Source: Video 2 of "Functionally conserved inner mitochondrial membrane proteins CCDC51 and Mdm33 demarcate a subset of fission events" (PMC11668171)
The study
The authors examine CCDC51, a human inner mitochondrial membrane protein, and the yeast protein Mdm33, and ask what they do in mitochondrial shape and dynamics. In human cells they lower CCDC51 by CRISPR interference (CRISPRi: dCas9-KRAB plus a guide RNA, giving stable knockdown) or by siRNA, and image living cells.

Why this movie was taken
It is one of three example movies following mitochondria over time in living U2OS (human osteosarcoma) CCDC51 CRISPRi cells. The cell transiently expresses mCherry-OMP25, an outer mitochondrial membrane marker (magenta), and mito-HaloTag labelled with the dye JF646, a mitochondrial matrix marker (green); overlap looks white. It is a single merged panel from single-plane spinning-disk confocal imaging at 37°C, showing a small region of one cell. There is no control cell in this movie. The printed clock runs from 0 to 118 sec over 61 frames, so about 2 s per frame. Scale bar 3 µm.

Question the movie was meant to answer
In a cell depleted of CCDC51, how do the shape and connections of mitochondria, seen by outer membrane and matrix markers, behave over about two minutes?

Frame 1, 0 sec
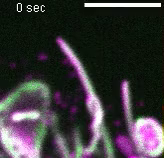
Mitochondria in this osteosarcoma cell are bounded by two membranes. mCherry-OMP25 marks the outer one and mito-HaloTag fills the matrix inside the inner one. In human cells generally, motors draw mitochondria into tubules along microtubules, the ER and Drp1 help divide them, and mitofusins and OPA1 fuse them. The inner membrane must change shape in step with the outer. CCDC51 sits in that inner membrane, and knocking it down asks whether tubule form and connections depend on it.

At the start, the network combines ordinary and abnormal-looking shapes. Two slender tubules, a long one and a shorter one, end freely, probably toward the cell edge, and both carry outer membrane and matrix signal. The shorter tubule runs down to a rounded mitochondrion about 1 µm across, whose matrix forms a rim around a centre rich in OMP25; whether they are continuous is unclear. That body could be a cup or curled sheet seen in section, or a swelling with matrix pushed aside; one plane cannot decide. Another mitochondrion arches around a space with diffuse OMP25 signal and a short rod. OMP25 puncta lacking obvious matrix may be vesicles or mistargeted marker. The slight sideways offset between markers along tubules is probably channel misalignment or movement between exposures. Without a control, none of this can yet be pinned on CCDC51 loss.

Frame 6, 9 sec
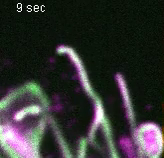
The long tubule is being reshaped within seconds, but no clear division or fusion occurs. The swelling near its base contracts into a small side bulge by 1–3 s, which is gone by 5 s, leaving a narrower shaft. The bulge carried both markers, so matrix and outer membrane probably flowed back into the tubule together, although a loop or short branch leaving the focal plane would look similar. The shaft kinks, then largely straightens, while its free tip draws back about 0.3 µm and curls into a hook, as if tension relaxed or motors pulled unevenly.

Below, two arms now diverge from a bright meeting point. This may be a true three-way junction or two overlapping mitochondria. The shorter tubule tilts and its tip reaches slightly farther out, so movement is local rather than whole-cell drift. The rounded mitochondrion keeps its matrix rim and OMP25-rich centre, making it a stable shape on this timescale, while the enclosed rod bends without breaking.

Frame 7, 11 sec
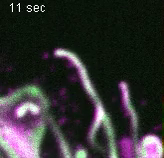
The shorter tubule buckles as it and the rounded mitochondrion beside it shift back together. In 2 s its tip retreats about 0.35 µm and the body's outer edge about 0.45 µm while the nearby three-way meeting point stays put, so they may share a tether or a motor pull. The tubule kinks midway but keeps both markers through the bend, so this is not division. The stronger marker offset at the kink is probably movement between exposures. Its lower shaft now runs past the rounded body's side with a gap at the top, which favours two neighbours over a stalk and its swelling, although a join lower down remains possible. The OMP25-rich centre and matrix rim survive the move.

Below the meeting point, a mitochondrial end that lay against one arm has withdrawn and looks rounded; contact is lost, but nothing shows the two were fused. That arm bends back toward its partner. The enclosed rod folds into a chevron, still continuous.

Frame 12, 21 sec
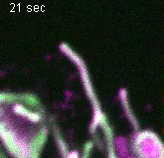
The network keeps flexing without a clear division or fusion. The long tubule's hook opens between 13 and 15 s, and its tip swings outward about 0.4 µm; the markers split there as it moves, then rejoin. A new kink by 19 s relaxes into a bend, suggesting changing pulls or pushes on a flexible tube. The meeting point persists, with both arms attached, modestly favouring a true junction.

The enclosed rod unfolds and turns to lie along the arch's inner side, so its chevron was reversible bending. Meanwhile the arch flattens, and matrix signal fades between its upper swelling and lower lobe. That stretch may be thinning or leaving the focal plane; a break cannot be claimed.

The shorter tubule now meets the top of the rounded mitochondrion, whose matrix rim looks more complete. This weakens my earlier leaning toward separate neighbours, although overlap remains possible. The withdrawn end below the junction extends again beside an arm, without evident fusion.

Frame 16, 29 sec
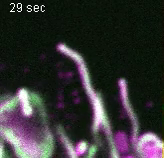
The bright rod turns steeply between 25 and 27 s, and its outer end now crosses the arch's matrix rim. It was therefore not simply enclosed: it probably lies above or below the arch, or slips through a gap in it. Its matrix stays much brighter than the rim's, so the two show no sign of fusing. The arch regains a faint but continuous rim where its matrix had faded, which makes a break there less likely.

The long tubule and its right arm now run together farther, and a matrix-bearing spur projects above their meeting point. This weakens my leaning toward a true junction, since two mitochondria sliding side by side would look the same.

The shorter tubule straightens and swings its tip outward about 0.5 µm between 25 and 27 s, then gives back roughly half of that by 29 s, as a brief motor pull might produce. Its lower shaft again passes beside the rounded mitochondrion, favouring neighbours. A small rounded mitochondrial profile moves into view below, but its origin is unclear, so division cannot be inferred.

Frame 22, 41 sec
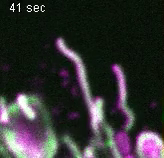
The shorter tubule comes free at its inner end, and it may have divided from the rounded mitochondrion rather than slid off it. Its outer tip advances about 0.9 µm from 31 to 35 s. At 33 s its inner end still reaches the rounded mitochondrion. By 35 s a dark gap separates them, yet a short stub carrying both markers remains on that mitochondrion's flank, where the tubule's lower shaft had run; the stub is gone by 37 s, as if drawn back. A tubule merely lying alongside would probably leave nothing behind, so a pull, probably by motors, may have parted a continuous mitochondrion. No constriction is resolved, Drp1 is unlabelled, and an unrelated fragment would look similar, so division is probable, not shown. Both markers fill the freed piece. It then buckles and its inner end curls by 41 s, as a slack tube would. A faint OMP25 spur without obvious matrix projects from the kink, possibly a thin outer membrane extension or an attached vesicle.

The rounded mitochondrion keeps its rim and OMP25-rich centre, so that shape does not need the tubule.

At the meeting point, the spur becomes a blunt end carrying both markers, further favouring overlapping neighbours over a three-way junction, though a short side branch remains possible.

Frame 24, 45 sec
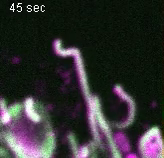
The freed shorter tubule goes slack and folds up rather than being carried outward. It straightens by 43 s, then its outer tip retreats about 0.6 µm in 2 s while the shaft bows into a C, as if an outward pull were lost or force pushed from the tip. Both markers follow the curve. Its inner end sweeps past an OMP25-rich oval body lacking obvious matrix, then points faintly toward the neighbouring arm; contact is possible, fusion is not shown. The OMP25 "spur" I noted stays behind as a faint punctum when the tubule straightens, so it was probably a nearby vesicle.

At the meeting point, the arm's blunt end separates from the long tubule at 43 s and its shaft continues downward alone, strongly favouring two sliding mitochondria over a junction or branch. The long tubule's outer part bends sharply without breaking.

The rounded mitochondrion becomes pointed, yet keeps its matrix rim and OMP25-rich centre: the arrangement persists although the outline deforms, perhaps under a pull.

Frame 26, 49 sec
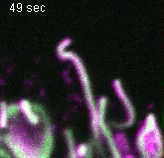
The rounded mitochondrion is being drawn out into a tapered tip, showing that its abnormal-looking body can still deform toward a tubule. Its outer end advances about 0.5 µm, mostly between 47 and 49 s, and both markers enter the point while the OMP25-rich centre stays behind in the wider body. Outer membrane and matrix therefore extend together, probably under a motor or ER-tether pull, although rotation of a cup-shaped body could look similar.

The shorter tubule's outer tip extends again and its shaft straightens, but its faint inner end stays beside the neighbouring arm, turning the C into a sharper bend. That end may be held there; contact is plausible, fusion is unresolved.

The arm's blunt end now tilts away from the long tubule, reinforcing two separate mitochondria, while the long tubule's hook folds inward without breaking. The arch's matrix rim looks rounder and more continuous around diffuse OMP25, further weakening a break and resembling the smaller rounded mitochondrion.

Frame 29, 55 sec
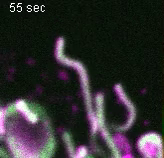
The rounded mitochondrion briefly grows a tubule-like neck, then takes it back, so its tubulation is reversible. The tapered end lengthens about 0.2 µm by 51 s, with matrix filling nearly to an OMP25-rich tip. It shortens by 53 s, and by 55 s a smooth dome sits roughly 1 µm back from the peak. The matrix thickens into a cap as the neck disappears, as if outer membrane and matrix flow back together once a motor or tether lets go; tilting out of the focal plane could contribute. The OMP25-rich centre survives throughout, so pulling does not resolve this internal arrangement. An OMP25 punctum near the tip lacks visible matrix, and nothing shows it pinched off.

The shorter tubule's sharp bend relaxes into a rounder bow while its inner end stays beside the arm, strengthening the case for tethering there, still without evident fusion. The long tubule's hook opens outward, again reversible bending.

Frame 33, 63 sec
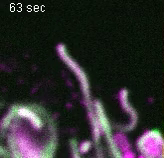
The long tubule straightens while its end is drawn inward. Its hook opens into a gentle bend, yet its tip, after a slight advance at 57 s, retreats about 0.3 µm overall. Opening a hook alone should push the tip outward, so the shaft was probably pulled toward the cell interior as well; sliding out of the focal plane would look similar. The OMP25-rich stretch near its base largely marks where it overlaps the arm, so it cannot show whether the whole tubule slides as a unit.

The shorter tubule flexes repeatedly about a fairly fixed inner end: it curls at 57 s, straightens at 59 s, then bends into an S by 63 s. This further supports tethering beside the arm, where its faint end still shows no clear fusion. The arm shortens slightly, leans back against the long tubule and gains a matrix-rich swelling, perhaps matrix pushed back from its tip.

The bright rod swings under the arch's rim and curves with it, without their matrices visibly mixing. The rounded mitochondrion's cap thins back to a rim around its persistent OMP25-rich centre.

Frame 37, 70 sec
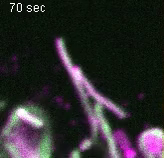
The shorter tubule's inner end breaks free and is pulled outward, turning the mitochondrion end for end. By 66 s that end has left the arm's side and folded up beside the old outer tip in a tight V. Within about 2 s it travels roughly 1.5–2 µm to the long tubule, while the old tip trails in a hook that straightens by 70 s. A flexible tube dragged by one end, probably by microtubule motors, would behave this way; the speed fits kinesin or dynein. The tethering I inferred was therefore temporary, and fusion with the arm is now unlikely.

The leading end lies against the long tubule, where OMP25 signal is bright. Summed signal from two overlapping membranes would explain this, and the end still projects as a blunt shoulder, so contact is shown but fusion is not.

The long tubule's base now bends to meet the small rounded profile, which may be its continuation entering focus or a touching neighbour. The rounded mitochondrion points briefly at 65 s, then rounds again.

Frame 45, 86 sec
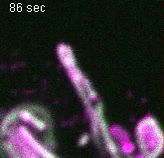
The shorter tubule is pulled outward along the long one until the two lie side by side. Its leading end reaches the long tubule's tip between 76 and 78 s, helped by the long tubule drawing back, while its trailing end follows roughly 1 µm and swings in alongside. Motors on a shared microtubule track could draw it in this way, perhaps with membrane adhesion. A narrow tip pokes beyond the pair at 80 s, then withdraws, leaving a thick, blunt end. The doubled width fits two overlapping tubules. The trailing end stays distinct, its matrix a narrow gap from the neighbouring arm's; OMP25 signal with little matrix lies in that gap by 86 s, so outer membranes or a vesicle may touch there. Close apposition does not demonstrate fusion.

At the long tubule's base, the small profile is clearly separate by 86 s, favouring a touching neighbour, although division or a link leaving focus remains possible. The rounded mitochondrion makes another matrix-filled point from 72 to 78 s, rounds, then lengthens again, its OMP25-rich centre intact. A thick two-marker mitochondrion enters beneath the arch, whose rim fades on one side.

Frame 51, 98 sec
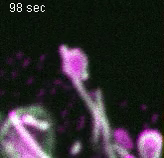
The paired tubules remodel at their outer end into a rounded body with an OMP25-rich centre and a matrix rim, much like the rounded mitochondrion nearby. At 88–90 s the pair bulges, a tiny spot where both markers dip appears in it, and a thin tip extends. By 92 s two matrix-bearing prongs diverge with OMP25 signal filling the space between them. By 94 s this is one body, about 1 µm across. OMP25 stays level across it while matrix at the centre falls to roughly 40% of the rim, as a flattened sheet with matrix pushed to its edge would show. The long tubule's shaft leads into it, and a matrix-rich knob probably marks the shorter tubule's trailing end.

A shared outer membrane around still-separate matrices would also fit, as if mitofusin-driven fusion had outpaced inner membrane fusion. One tubule folding or flattening could look similar, so fusion remains unproven. Either way, tubules can adopt this shape within seconds.

The neighbouring arm's end meets that knob at 88–90 s, with bright OMP25 signal where they touch, then stands clear by 92 s, so that contact was brief. The original rounded mitochondrion retreats about 0.5 µm with its internal pattern intact.

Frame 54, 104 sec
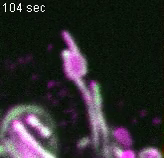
The new rounded body sends out a tubule at its outer end, as the original rounded mitochondrion did earlier, so such bodies can give rise to tubules as well as form from them. A tip emerges at 100 s, projects about 0.7 µm by 102 s and then holds, while the trailing knob on the opposite side rises and blends into the body's flank. The other outer knob, probably the long tubule's end, draws back slightly. The shorter mitochondrion sliding outward along the long one would explain these linked shifts, but a motor or tether drawing a tubule from a single merged or flattened body would too. The movement therefore does not say whether one mitochondrion or two is present. Matrix still lines the body's two sides with OMP25 signal between them, and the tip carries both markers.

The original rounded mitochondrion retreats about 0.8 µm toward the interior, rim and centre intact, so its form tolerates transport too. Beneath the arch, the thick mitochondrion's tip withdraws from the rim, which again looks continuous, arguing against fusion there. The neighbouring arm advances slightly; its marker split is probably movement between exposures.

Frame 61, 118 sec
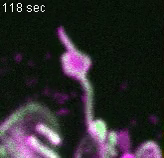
The neighbouring arm collapses back along the long tubule and thickens into a bulb. Its tip retreats slowly to 108 s, the shaft buckles by 110 s, and by 114 s a short, thick end has replaced it, about 1 µm back, reaching 1.5 µm by 118 s. Both markers brighten as it shortens, so the arm's contents are probably gathered into a wider tube, though folding through the focal plane could add signal. Matrix fills the bulb's core while OMP25 dips there and brightens around it, as in an ordinary swelling and the reverse of the rounded bodies. The arm already looked matrix-rich beside the long tubule, so the bulb need not mean that matrix is being compacted. The long tubule's shaft stays intact as the arm withdraws, further support for separate neighbours.

The new rounded body keeps its matrix rim, OMP25-rich centre and outer tubule to the end, so this shape lasts at least 20 s. An OMP25 spur with little matrix flickers on its flank at 106 s only. Its outer knob blends into the rim by 118 s, leaving one shaft on each side. That would fit fusion or a single flattened mitochondrion, without proving either. The original rounded mitochondrion moves outward again, its pattern intact. A faint matrix-rimmed loop appears near the long tubule's base, probably from another plane. Without a control, CCDC51's contribution remains open.

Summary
Two membranes shape each mitochondrion, while motors and tethers probably bend, pull and bring these organelles together. Here, slender tubules coexist from 0 sec with rounded mitochondria that have a matrix rim and an OMP25-rich centre. The tubules bend reversibly throughout. By 35 sec the shorter tubule comes free of the rounded mitochondrion, leaving a brief two-marker stub behind, so a division is probable but not proved. From 47 to 51 sec that rounded body extends a tapered neck, which it takes back by 55 sec, keeping its centre. By about 68 sec the shorter tubule swings over to the long one, and by 86 sec they lie side by side. From 88 to 98 sec their outer end bulges, splays and rounds into a body like the original, with OMP25 signal spanning two matrix-bearing prongs; it sends out a tubule by 102 sec and persists to 118 sec. Meanwhile, the neighbouring arm shortens and thickens into a matrix-filled bulb by 114 sec.

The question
The movie answers partly. In this depleted cell, mitochondria switch between tubules and wider bodies within seconds. Rounded bodies with an OMP25-rich centre are present at 0 sec, deform at 49 sec and arise from paired tubules between 88 and 98 sec, lasting to 118 sec. The report's two other recordings of CCDC51 CRISPRi cells show the same kind of body, so it recurs; in one, such a body on a tubule opens into a fork within about 2 sec. Connections are less clear: the meeting point at 29 sec proves to be neighbours by 43–49 sec, 31–35 sec probably shows a division, and 88–98 sec may be fusion. If that division is real, depletion does not abolish division, but one event in one plane says nothing about its rate. In yeast lacking Mdm33, division likewise continues, at strongly reduced frequency [PMC4680886]. Without a knockdown control, none of this can be assigned to CCDC51 loss.

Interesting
First, in rounded bodies OMP25 stays level from edge to edge while matrix at the centre falls to roughly 40% of the rim. The swollen arm at 114–118 sec shows the opposite, matrix in the core with OMP25 dipping there, so simple swelling does not explain the bodies. Flattened sheets with matrix pushed to the edge fit best; a cup, or an outer-membrane compartment lacking matrix, remains possible. A companion depleted cell shows a large body of this kind folding in along a slit into two rimmed discs, as a sheet could. Yeast lacking Mdm33 form hollow spheres and extended stretches without cristae [PMC4680886]. The pattern is clear, the geometry uncertain. Fast volumetric super-resolution imaging, an inner membrane marker and correlative electron tomography would test it, with CCDC51 re-expression testing cause.

Second, the body formed at 88–98 sec may reflect outer membrane fusion ahead of matrix merging. I hold this with low confidence, since one tubule flattening could look similar, and in a companion depleted cell the end of a single tubule with a small side knob becomes such a body within about 2 sec. Photoactivated matrix and outer membrane markers in one partner would show whether each mixes; mitofusin or OPA1 depletion would test the machinery.

Third, the stub at 35 sec suggests a tubule pulled from a wide body until it parted. Confidence is moderate, as an unrelated fragment could mimic it. Labelled Drp1 would show whether the division machinery acts there, and a photoactivated matrix marker beforehand would show whether the two were continuous.

